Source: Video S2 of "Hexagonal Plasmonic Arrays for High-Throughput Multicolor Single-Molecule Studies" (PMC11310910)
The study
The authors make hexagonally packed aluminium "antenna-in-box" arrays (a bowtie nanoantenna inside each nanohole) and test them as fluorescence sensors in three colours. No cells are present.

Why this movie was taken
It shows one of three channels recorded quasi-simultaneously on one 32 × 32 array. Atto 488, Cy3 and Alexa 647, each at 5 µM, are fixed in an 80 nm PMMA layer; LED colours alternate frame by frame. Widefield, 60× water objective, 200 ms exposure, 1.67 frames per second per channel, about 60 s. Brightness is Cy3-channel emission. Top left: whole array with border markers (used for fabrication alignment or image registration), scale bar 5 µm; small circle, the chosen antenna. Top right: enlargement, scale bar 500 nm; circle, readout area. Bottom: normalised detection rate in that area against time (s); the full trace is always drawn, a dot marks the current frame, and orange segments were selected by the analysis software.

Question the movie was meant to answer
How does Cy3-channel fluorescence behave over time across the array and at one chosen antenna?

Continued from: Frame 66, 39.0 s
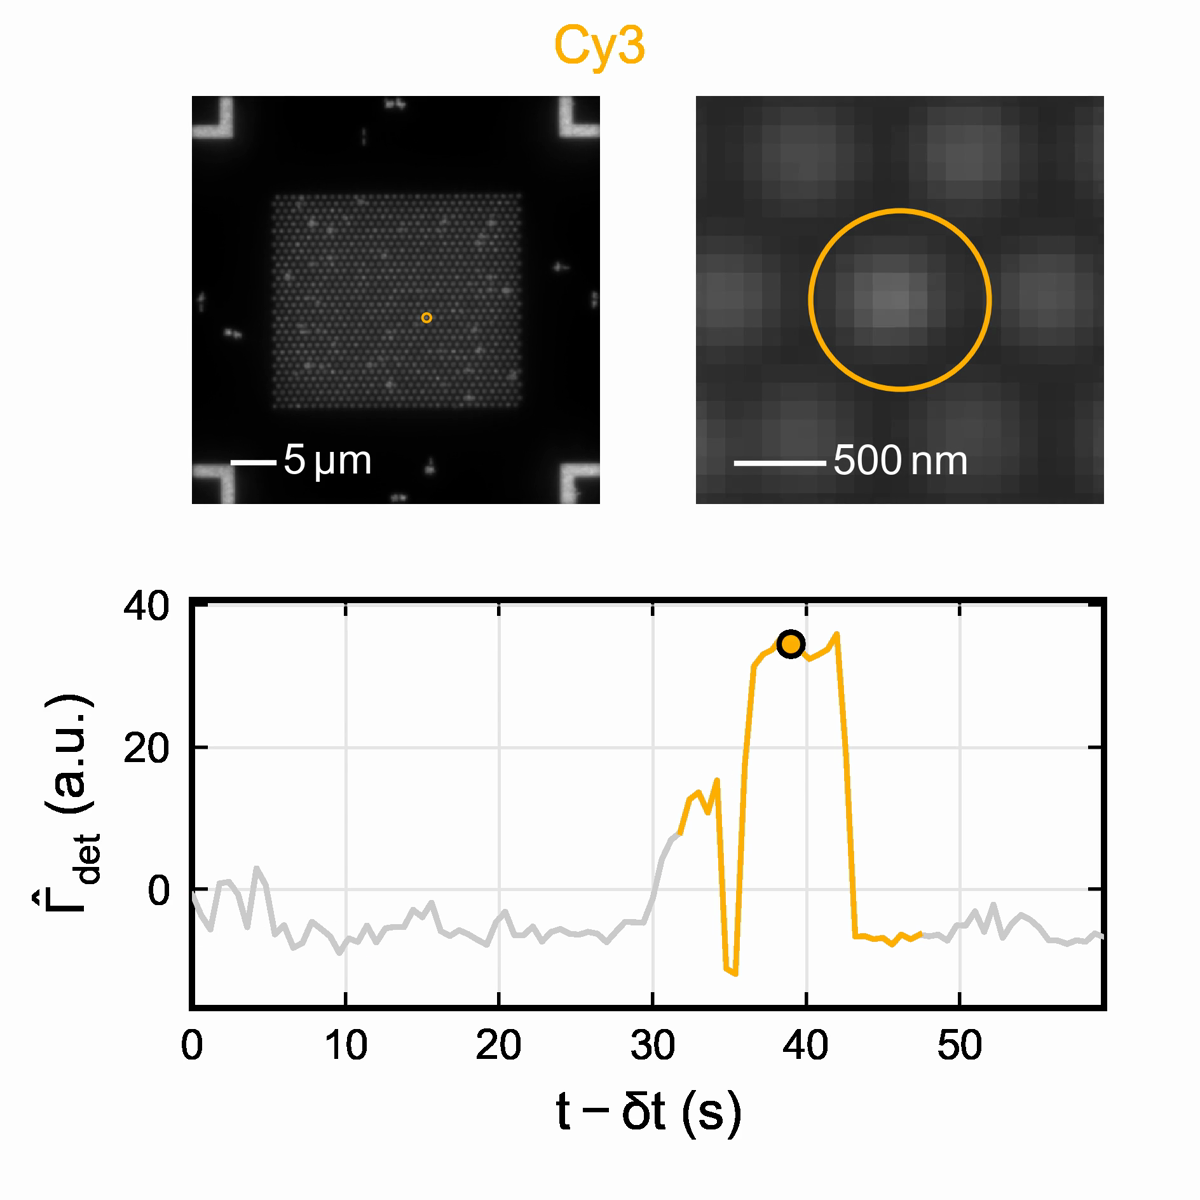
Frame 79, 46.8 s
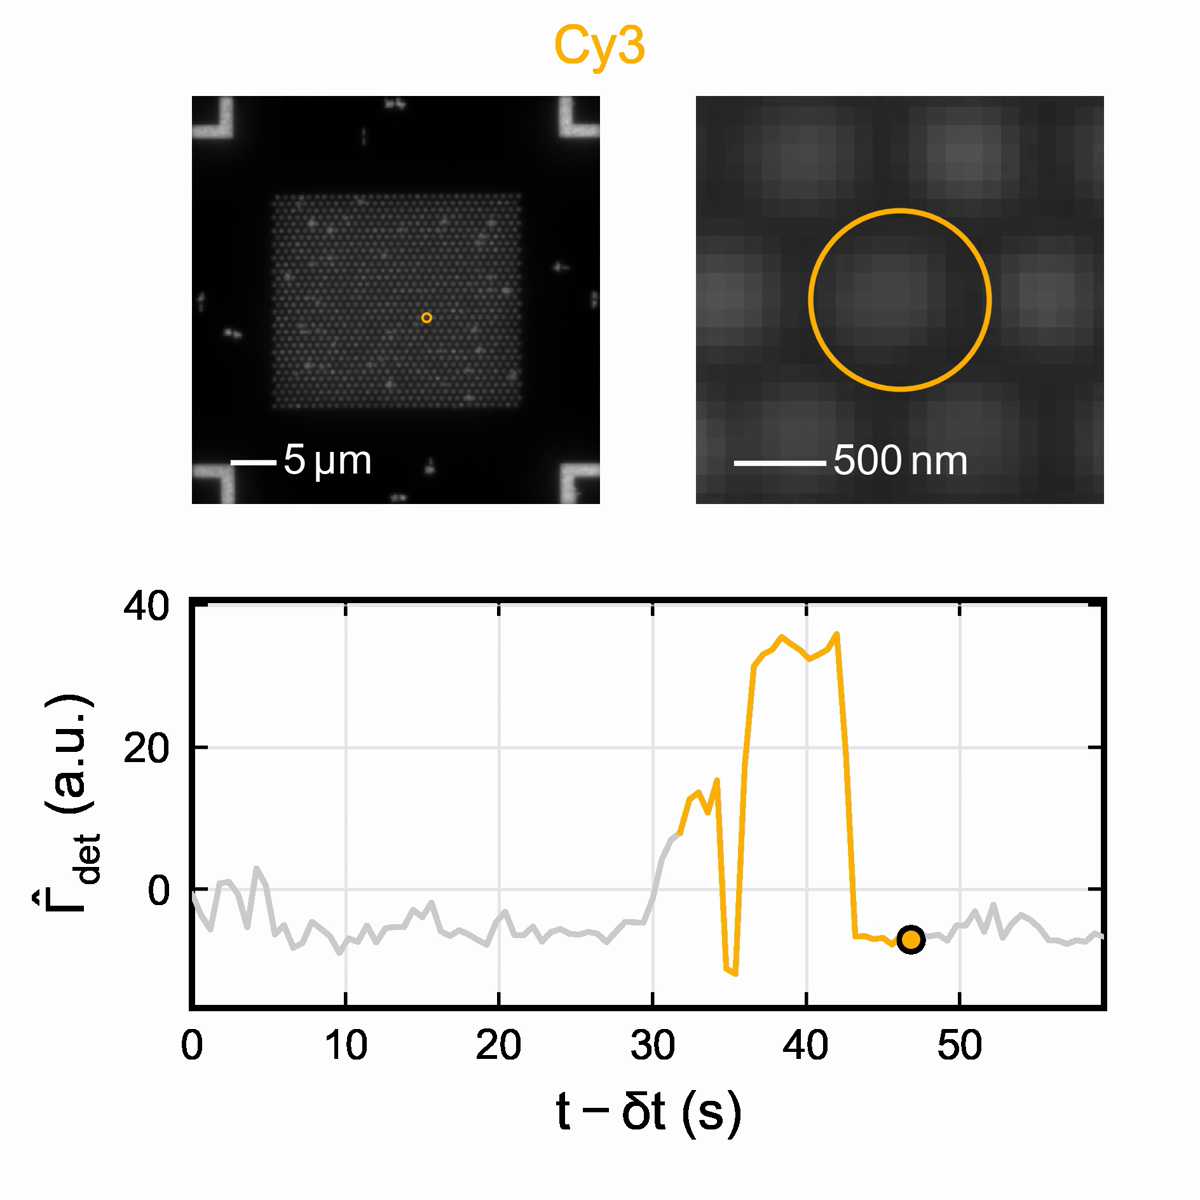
The chosen antenna loses its strongly enhanced emission, most likely because a Cy3 in or near the gap has bleached or entered a long dark state. The rate holds at about 32 to 36 until 42.0 s, passes through about 19 at 42.6 s and reaches about −7 at 43.2 s, where it stays between about −6 and −8. The box loses about a quarter of its light in those two samples and is now about 12% dimmer than its neighbours. They show no matching fall, so the loss is local.

The new floor is the same dark state as the brief dip. At both times the box is 11–12% dimmer than its neighbours, although the trace reads −12 in one and −7 in the other; the scale has shifted with the subtracted background. By contrast, the box was brighter than its neighbours throughout the quiet period before 28 s, when the trace also read about −7. Equal readings there do not mean equal light, which supports an emitter that was on early and is now off.

The step down now matches the step up at 36 s, so probably the same emitter came on and was lost. Both transitions contain one intermediate sample at about 60–70% of the full step, which fits switching partway through an exposure, though an intermediate emissive state or a second emitter remains possible. The upper-left neighbour flickers up between about 41 and 44 s and then drops below its earlier level, a separate event at another antenna.

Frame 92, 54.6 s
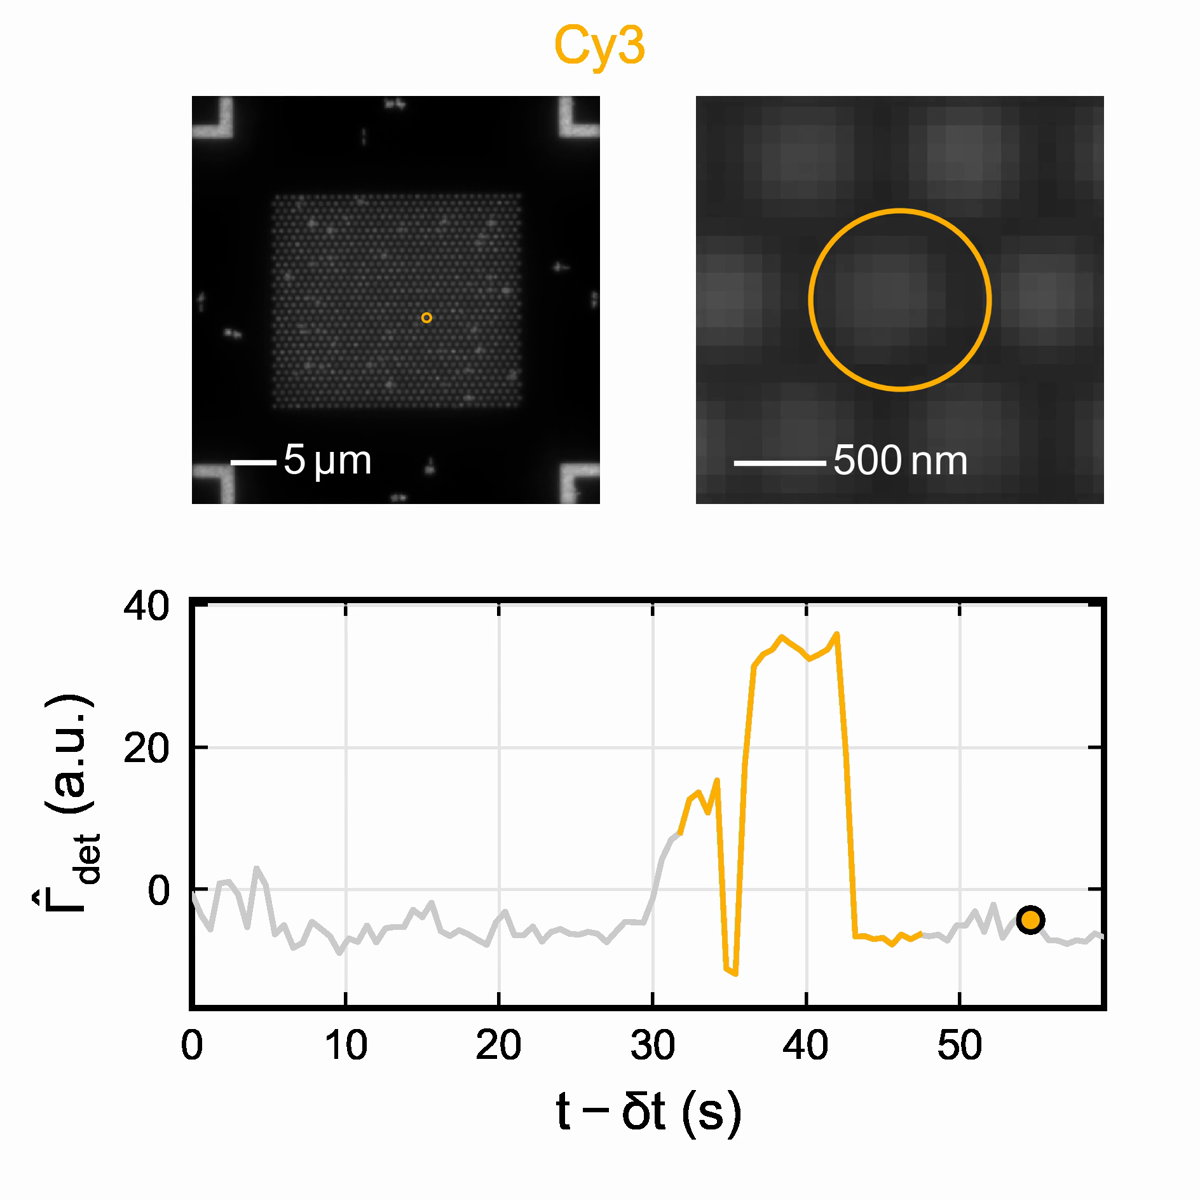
The chosen antenna stays dark in the sense that matters: its strongly enhanced Cy3 emission does not return, now more than 11 s after the loss, against roughly 1 s for the earlier dark episode. That makes bleaching the likeliest cause, although a much longer dark state remains possible.

The detection rate holds near −7 until about 49 s, then flickers between about −7 and −2 and reads about −4 now. This is no larger than the flicker of the first 5 s, the box itself hardly changes, and the software selected none of it. It is probably noise or the blinking of weakly coupled dyes around the gap; a faint reappearance of the same molecule cannot be excluded.

The box still glows, about a tenth below its neighbours, with light that probably comes from pooled dye and background. After roughly 18 s of Cy3 excitation the array has lost about a third of its starting brightness. That general decline is slow and smooth, so it cannot account for the abrupt loss here, which was a separate local event on top of it. The brightest features keep their places while dimming too.

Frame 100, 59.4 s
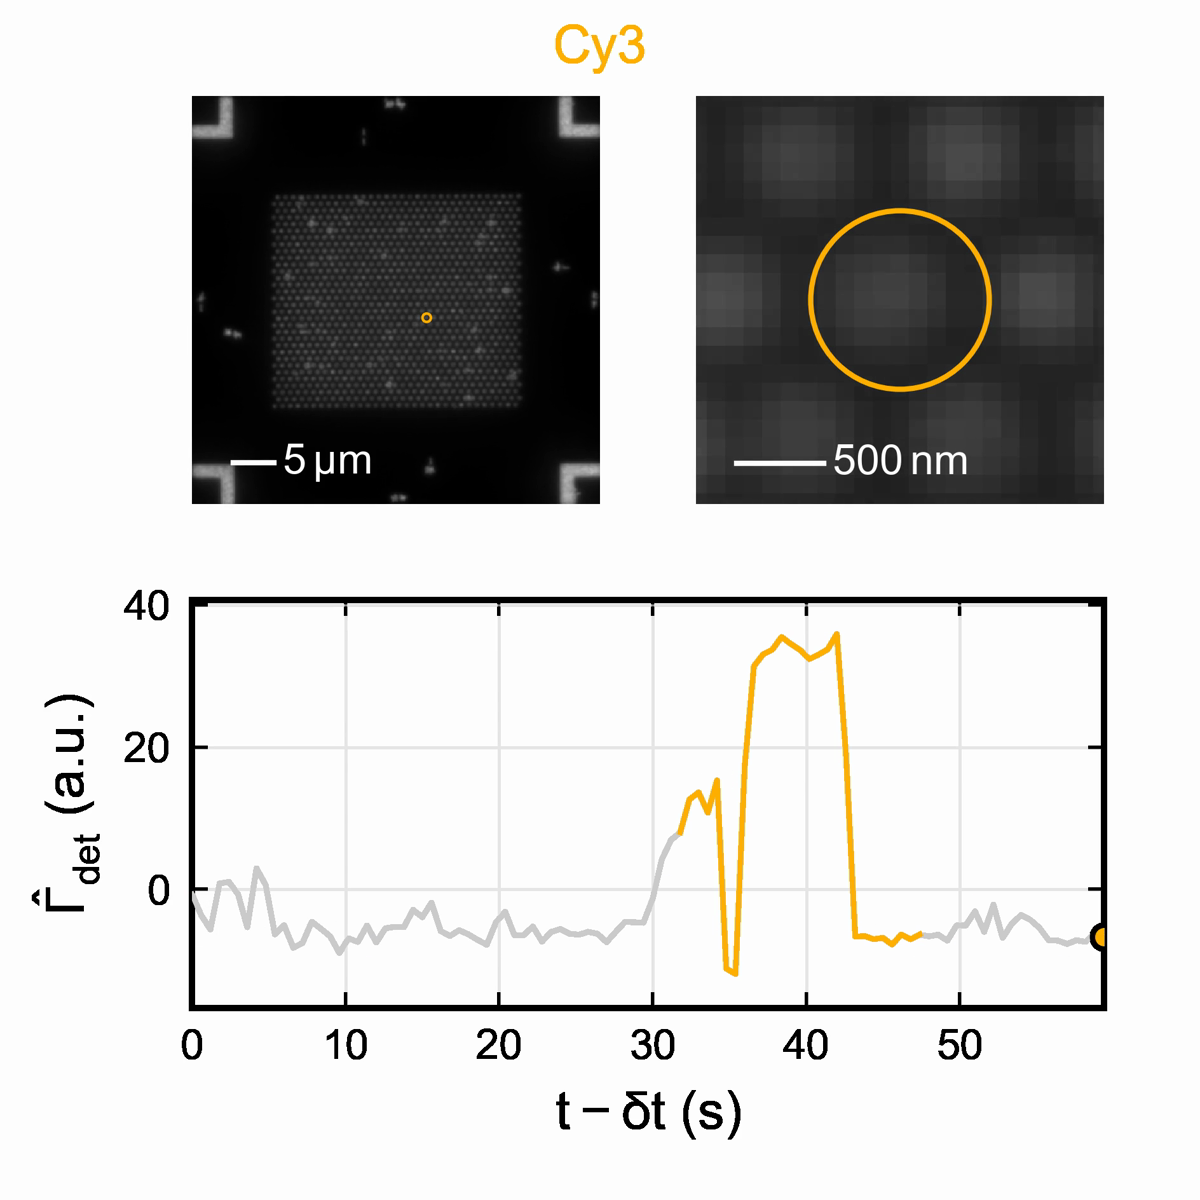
The chosen antenna ends the recording dark, with no return of the strongly enhanced emission for about 16 s. The mild flicker after 49 s dies away: the detection rate falls from about −4 to between −6 and −8 by 56 s and reads about −7 at the end. The box remains about a tenth dimmer than its neighbours, as it was straight after the loss, so what is left is probably pooled background and weakly coupled dyes.

Bleaching is the best explanation. The box had outshone its neighbours for most of the first 34 s and dropped out only for about 1 s, so this dark period is far longer than the only other one seen. One earlier dark episode is too small a sample to exclude a long-lived dark state.

Across the array, brightness is down by about 36% after some 20 s of Cy3 excitation, and the decline is slowing. Sites differ in how much they have lost, from roughly a quarter to more than a third, and some fell in steps, which points to bleaching more than to a fading lamp. The large reversible switching at this antenna, on top of a slowly bleaching pool, fits a single well-coupled emitter, though the trace alone cannot prove there was only one.

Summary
Each aluminium nanohole screens out most dye beyond it, while its bowtie gap concentrates light on any well-placed molecule. PMMA limits diffusion, so a box's emission should mainly follow its dyes' switching and bleaching.

Across the array, Cy3-channel brightness falls smoothly by about 36% over the minute. The losses differ from site to site, and some come in steps, so bleaching is the likeliest main cause, although falling illumination may contribute.

The chosen antenna emits from the start. As the surrounding dye bleaches, its box keeps more of its light and stands about 10% above its neighbours by 30 s. It then goes dark for about 1.2 s at 34.8–35.4 s, recovers to about 16% above its neighbours from 36.6 to 42.0 s, and drops by 43.2 s to about 12% below them, where it roughly stays. One strongly coupled Cy3 that is on for most of the first 42 s, enters a brief dark state and then bleaches is the likeliest explanation.

The detection-rate trace has to be read with care. It follows the fast switching well, but apparently has a slowly fitted background removed, so its low early readings and its ramp at 28–33 s do not mean that an emitter was off and then came on.

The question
The movie answers this partly. Across the array, emission declines steadily, the brightest features persist in place, and about forty of the roughly one thousand sites show an abrupt change of more than a tenth, mostly downwards; small steps would be missed. At the chosen antenna, emission is steady or slowly falling, switches off and on once, and is lost. The box's brightness relative to its neighbours shows this most directly: compare 0.0, 31.2, 35.4, 39.0 and 46.8 s. The chosen antenna is not unique in switching, but how often such events involve single molecules cannot be told, and the movie proves neither a single emitter nor permanent bleaching.

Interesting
First, the trace climbs by about 18 units between 28 and 33 s while the box's brightness stays level. A baseline fitted to the box's own brightness, of the kind used for related antenna measurements (PMC10173688), produces a similar ramp, and the Alexa 647 trace also rises while its box does not. Confidence that the ramp is mostly an analysis effect is fairly high; the authors' uncorrected counts would settle it.

Second, the emitter's contribution changes modestly across the dark episode: the step down removes about two-thirds of what the step up restores. One dye changing orientation or environment could do this, or a second, weaker emitter. I am unsure; polarisation-resolved recording and photon antibunching would help.

Third, the two dark levels are the same relative to the neighbours, 11–12% below them, although the trace reads −12 and −7. The same emission was therefore probably lost both times, and the box's earlier, brighter state was not an empty gap. Confidence is moderate; longer recording could show whether the dye ever returns.

